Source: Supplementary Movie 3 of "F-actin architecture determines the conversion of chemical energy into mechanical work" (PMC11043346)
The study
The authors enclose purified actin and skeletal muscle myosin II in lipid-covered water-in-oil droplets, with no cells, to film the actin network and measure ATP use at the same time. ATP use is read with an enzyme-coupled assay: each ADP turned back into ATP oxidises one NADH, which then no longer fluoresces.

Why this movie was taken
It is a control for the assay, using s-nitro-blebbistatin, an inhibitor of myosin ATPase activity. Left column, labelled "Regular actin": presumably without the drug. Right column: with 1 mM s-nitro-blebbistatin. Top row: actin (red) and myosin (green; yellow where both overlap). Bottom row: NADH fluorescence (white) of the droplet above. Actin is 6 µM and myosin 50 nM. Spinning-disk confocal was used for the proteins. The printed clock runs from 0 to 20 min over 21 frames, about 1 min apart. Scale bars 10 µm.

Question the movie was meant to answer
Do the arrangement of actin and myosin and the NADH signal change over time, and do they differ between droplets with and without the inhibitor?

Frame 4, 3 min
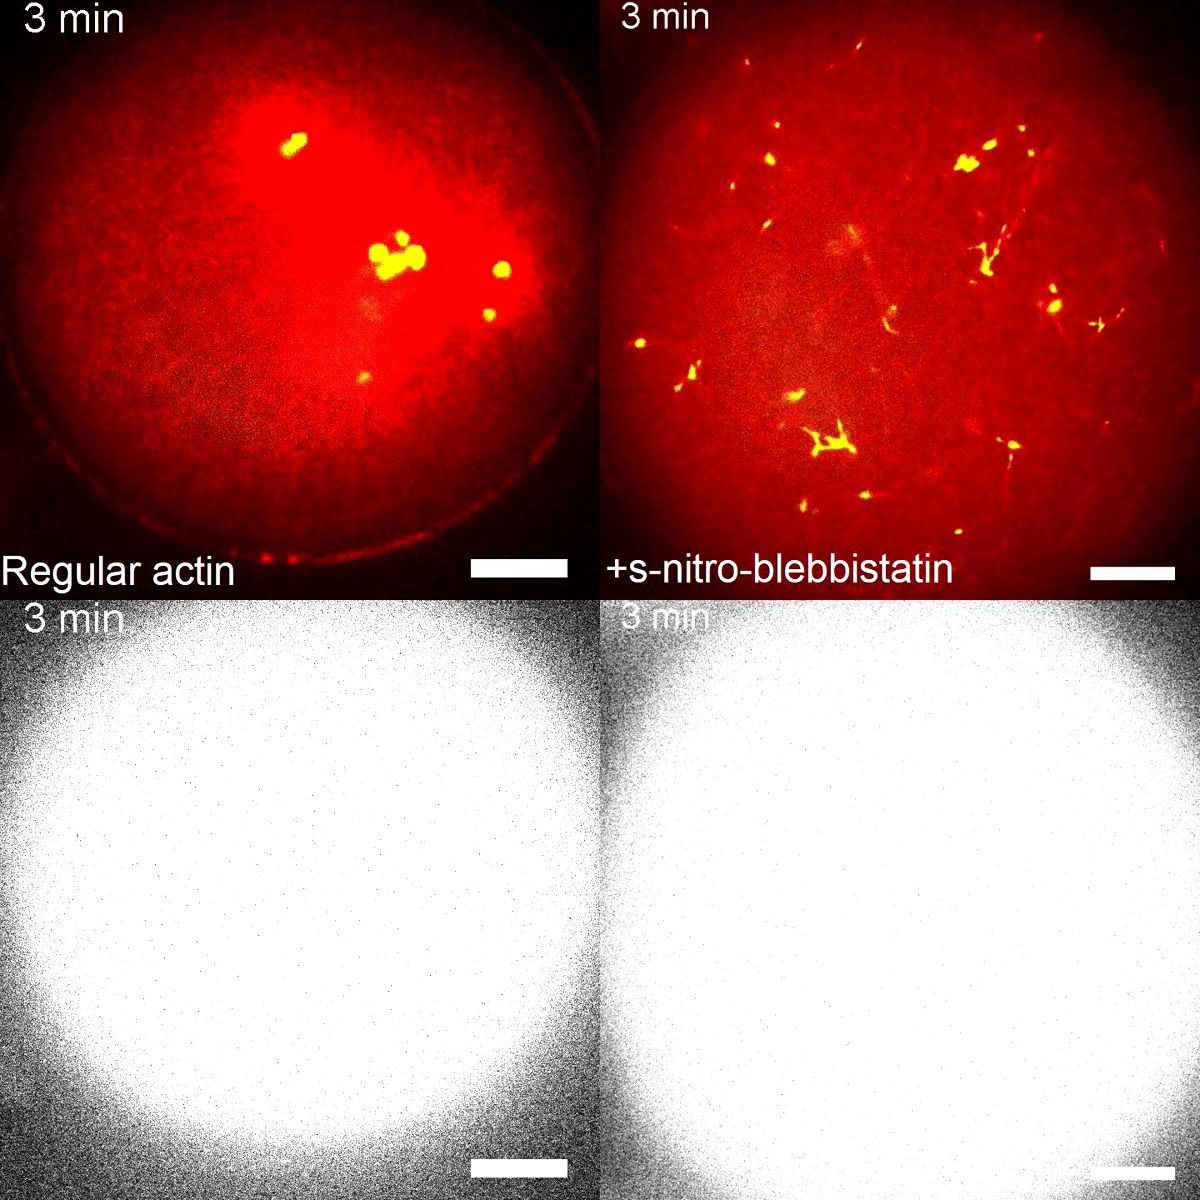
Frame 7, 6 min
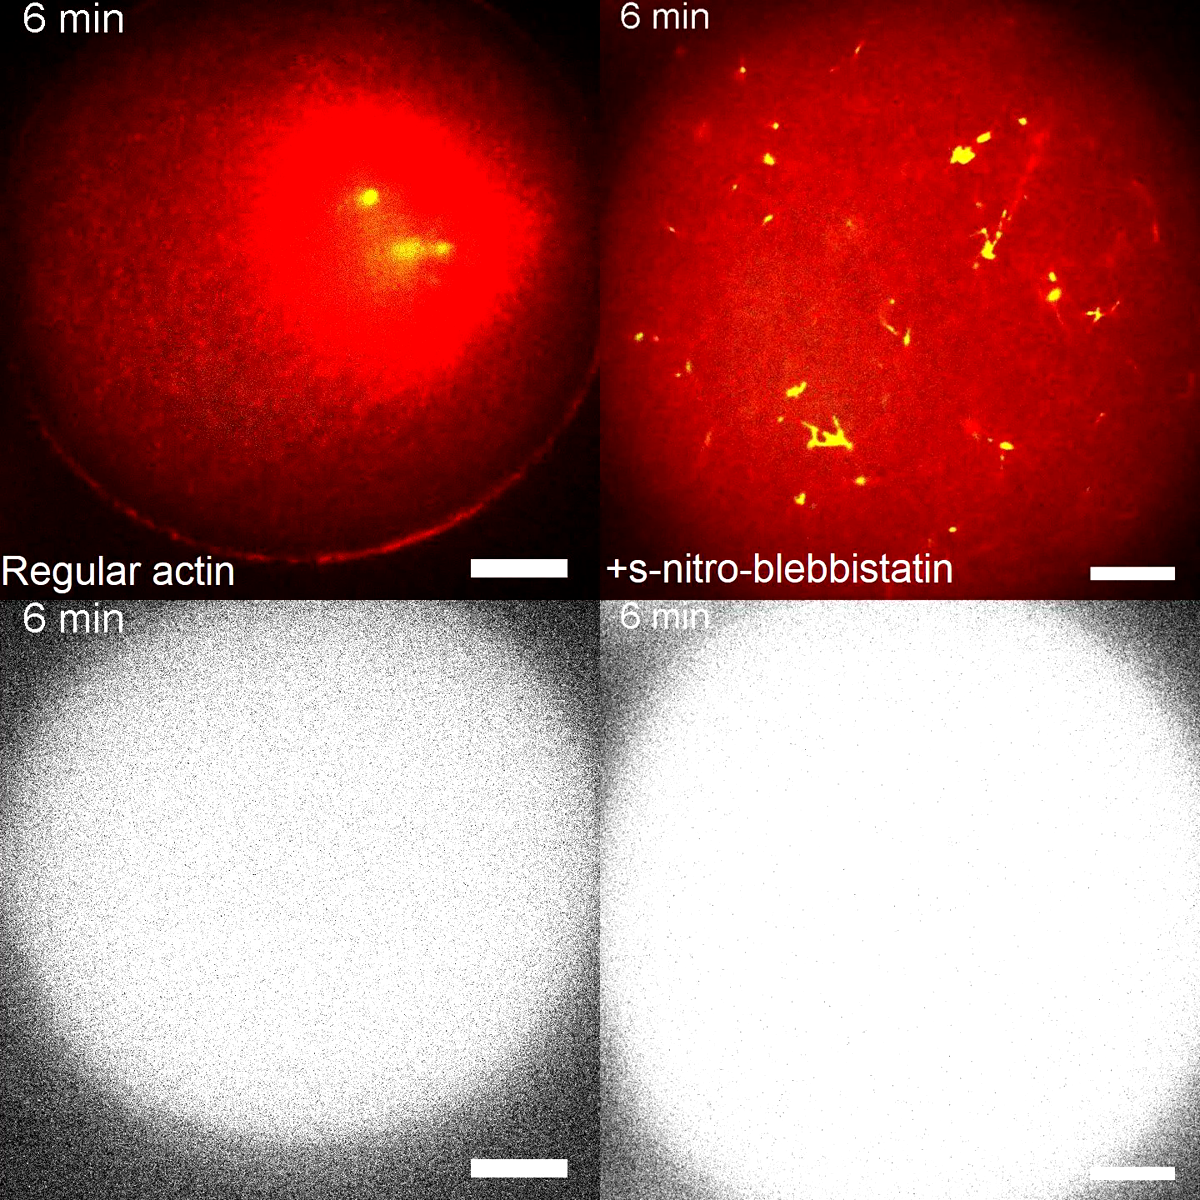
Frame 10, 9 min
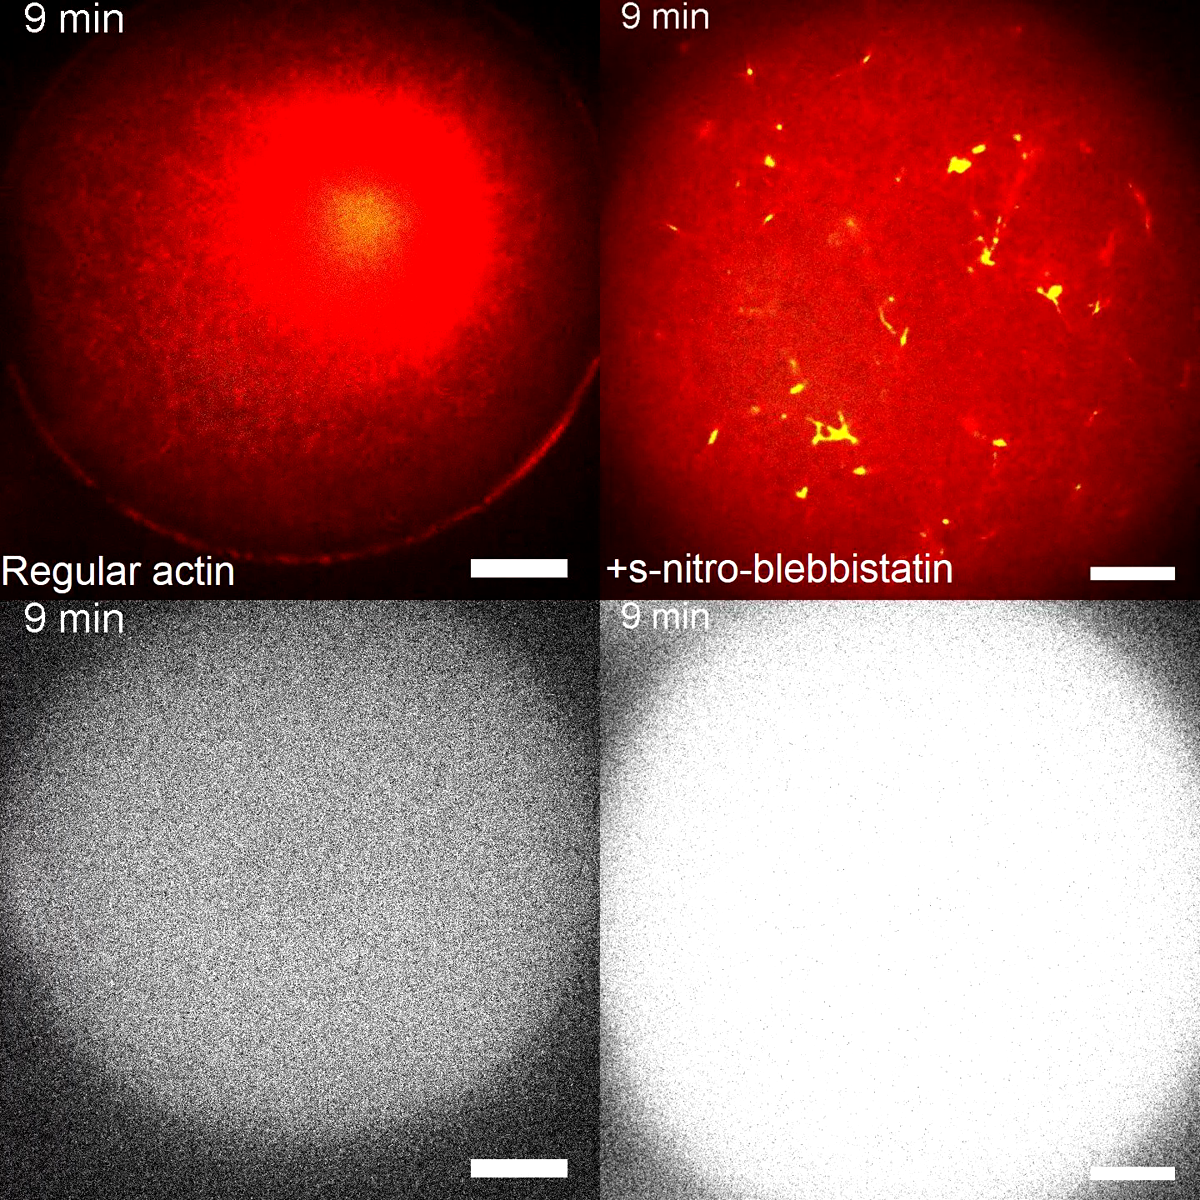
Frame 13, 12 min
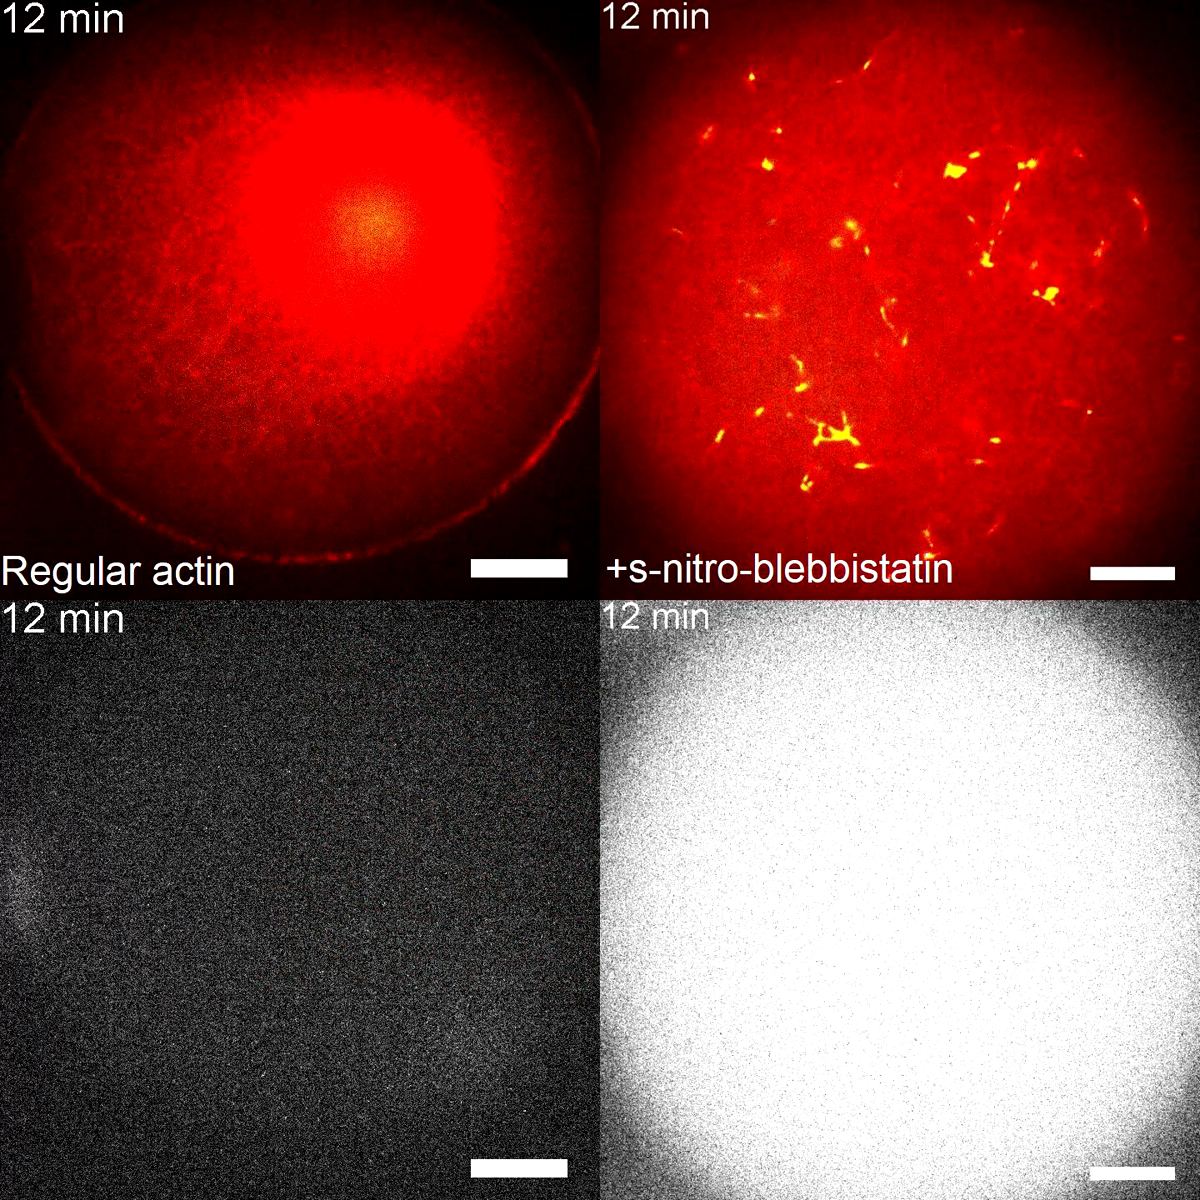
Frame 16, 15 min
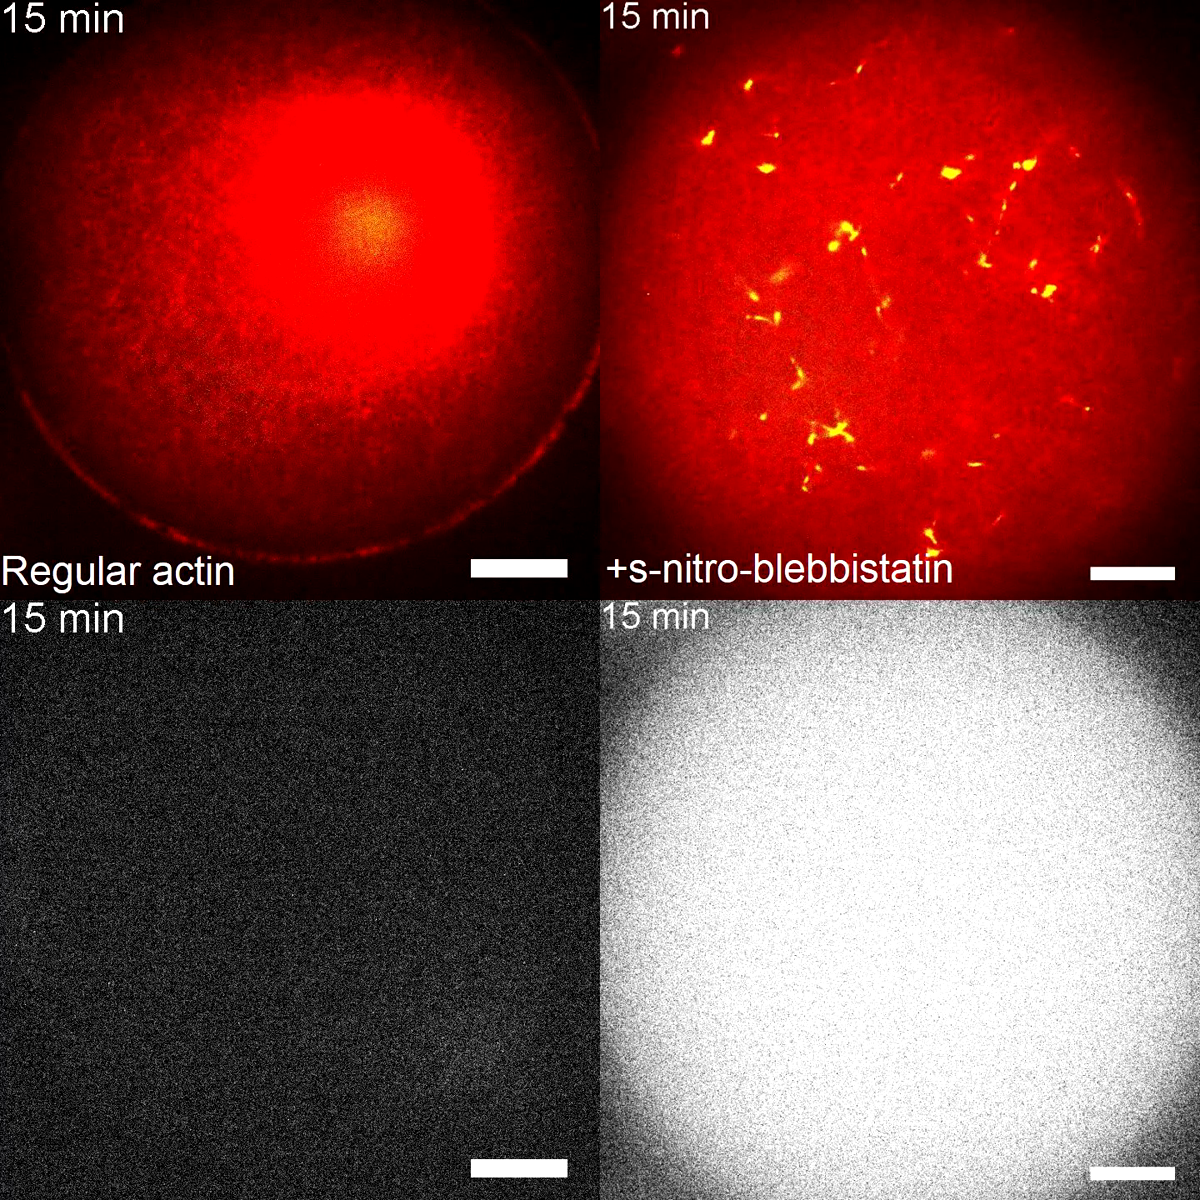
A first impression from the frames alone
ATP use runs at a nearly constant rate through collapse and arrest. Seen: once interior NADH leaves saturation (from about 4 min) it falls by similar steps each minute until near the floor at 12 min. The unsaturated edge was already below half by 6 min, as expected if a similar rate held from the start. Meanwhile the network goes from fast merging of foci to almost no visible movement after about 8 min, and neither a burst nor a slowdown in NADH loss accompanies that change. Established: the coupled assay reports total ATP turnover while the coupling enzymes are not limiting. Inference: most myosin heads may cycle at a rate set by their chemistry or by local actin binding, with only a small share of ATP going into net contraction; a compacted, stalled network would then cost about as much as a moving one. A coupling enzyme working at its maximum rate would give the same straight line.

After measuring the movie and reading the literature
ATP use continues after the network stops contracting
In 3 of 3 separate droplets of purified actin and myosin, ATP was still burned at roughly 65-100% of its earlier rate after the network had collapsed and visibly stopped, until the reporter chemical ran out.

Tests that went against the claim come first. The first reader said ATP use runs at a nearly constant rate through collapse and arrest. When I used only unclipped pixels, the rate after arrest was 0.81-0.99 of the earlier rate in this droplet, 0.65-0.71 in Movie 2 and 0.89-0.92 in Movie 4's late window. Synthetic clipped data returned known ratios correctly. A slowdown of up to a third is therefore possible, and my earlier equal slopes for Movie 2 came from partly clipped pixels. Droplets with 25 nM myosin or 1 mM ATP also shallow, some by half. But the Arp2/3 droplet, which never collapses into one mass, shallows too, so the curve cannot be blamed on arrest; glare or display scaling may contribute.

What remains is simple. Foci merge and the network collapses within five to eight minutes; image change falls about 30-fold. NADH keeps falling without a burst or a stop until it reaches the floor at 12-13 min. Continued loss at 65-100% of the earlier rate is seen in 3 of 3 independent 50 nM droplets. The untreated panels of Movies 1 and 8 look like this same droplet and are not counted.

The cause is inferred. Enzyme limitation is unlikely: the paper's rate scales with myosin dose and falls with inhibitor, and the enzymes are nominally in large excess. Bleaching is excluded by flat NADH-only droplets. Most heads probably keep cycling on actin whether or not the network shrinks; contraction takes under 1% of the energy by the paper's lower-bound estimate. That does not prove independence of load: fimbrin-bundled networks slow strongly. Whether heads in the collapsed mass are loaded, or whether slow flow persists in its saturated core, is untested; flow in the periphery could not be measured.

The source paper already plots the ingredients. Its fluorescence-based strain at 50 nM levels off by 8-10 min with power nearing zero (Supp Fig 6), and mean NADH keeps falling (Fig 1g), although its PIV-based strain and power do not stop (Fig 1k,l). It also reports high ATP use without contraction in branched networks. I did not find the two joined within single droplets; the authors instead suggest that confinement in contracted aggregates may alter ATP use. Muscle uses more ATP when shortening, so the size of the slowdown is worth measuring from raw, unclipped images, but this movie cannot give it. Overall: a real but mostly expected pattern, with constancy overstated.

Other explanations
1. Real slowdown on collapse of 10-35%. For: ratios below 1 in nearly all windows. Against: the Arp2/3 droplet shallows without collapse. About 45%.
2. Optical or background curvature (out-of-focus glare, neighbouring droplets, display scaling) makes a straight decay look curved. For: centre and rim disagree in sign, Arp2/3 too, Movie 4 signal rises early. About 40%, overlapping with 1. Only raw data can separate them.
3. Coupling enzymes at their limit. Against: rate scales with myosin and falls with inhibitor; PK 10 and LDH 16 U/mL are nominally 10,000-16,000 uM/min against about 50. Enzyme doubling not done. About 3%.
4. Bleaching. Against: NADH-only droplets flat. About 2%.
5. Hidden motion. For: saturated core; PIV-based mean strain still rises to 20 min and power stays above zero. Against: fluorescence-based strain plateaus. About 35%.
6. Opposing changes cancel (less shortening, denser actin). Untested, about 15%.
7. End at 12-13 min is a shutdown. Against: NADH is at its floor. About 2%.

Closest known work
Nearest: PMC11043346 (source, opened). Same droplets; continued NADH loss and the contraction plateau are plotted separately, and high ATP use without contraction is the Arp2/3 headline. Left as new: only the within-droplet before/after comparison, in 3 droplets, from 8-bit movies.
PMC13320965 (preprint, passages read): calorimetry; dissipation depends on network state, non-monotonic in myosin; crosslinked, compared across doses, no large-scale contraction in the heat assay.
PMC9813177 (review, passages read): muscle fibres split ATP faster when shortening than when isometric; ordered loaded fibres.
PMC6251913 (abstract only): entropy production is highest in non-contractile actomyosin; not ATP use.

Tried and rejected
Centre-only slopes as proof of constancy: withdrawn, clipped pixels flatten the early part. Peripheral flow tracking: too noisy. Movie 1 and 8 untreated panels as replicates: same droplet. Movie 4 early slope: signal rises at first. Reading the shallowing as caused by arrest: not accepted, as the non-collapsing Arp2/3 droplet shallows too. 25 nM and 1 mM ATP droplets: stop late or gradually, so no clean test; reported anyway because they slow. Not possible here: raw unsaturated data, enzyme doubling, inhibitor added after arrest.

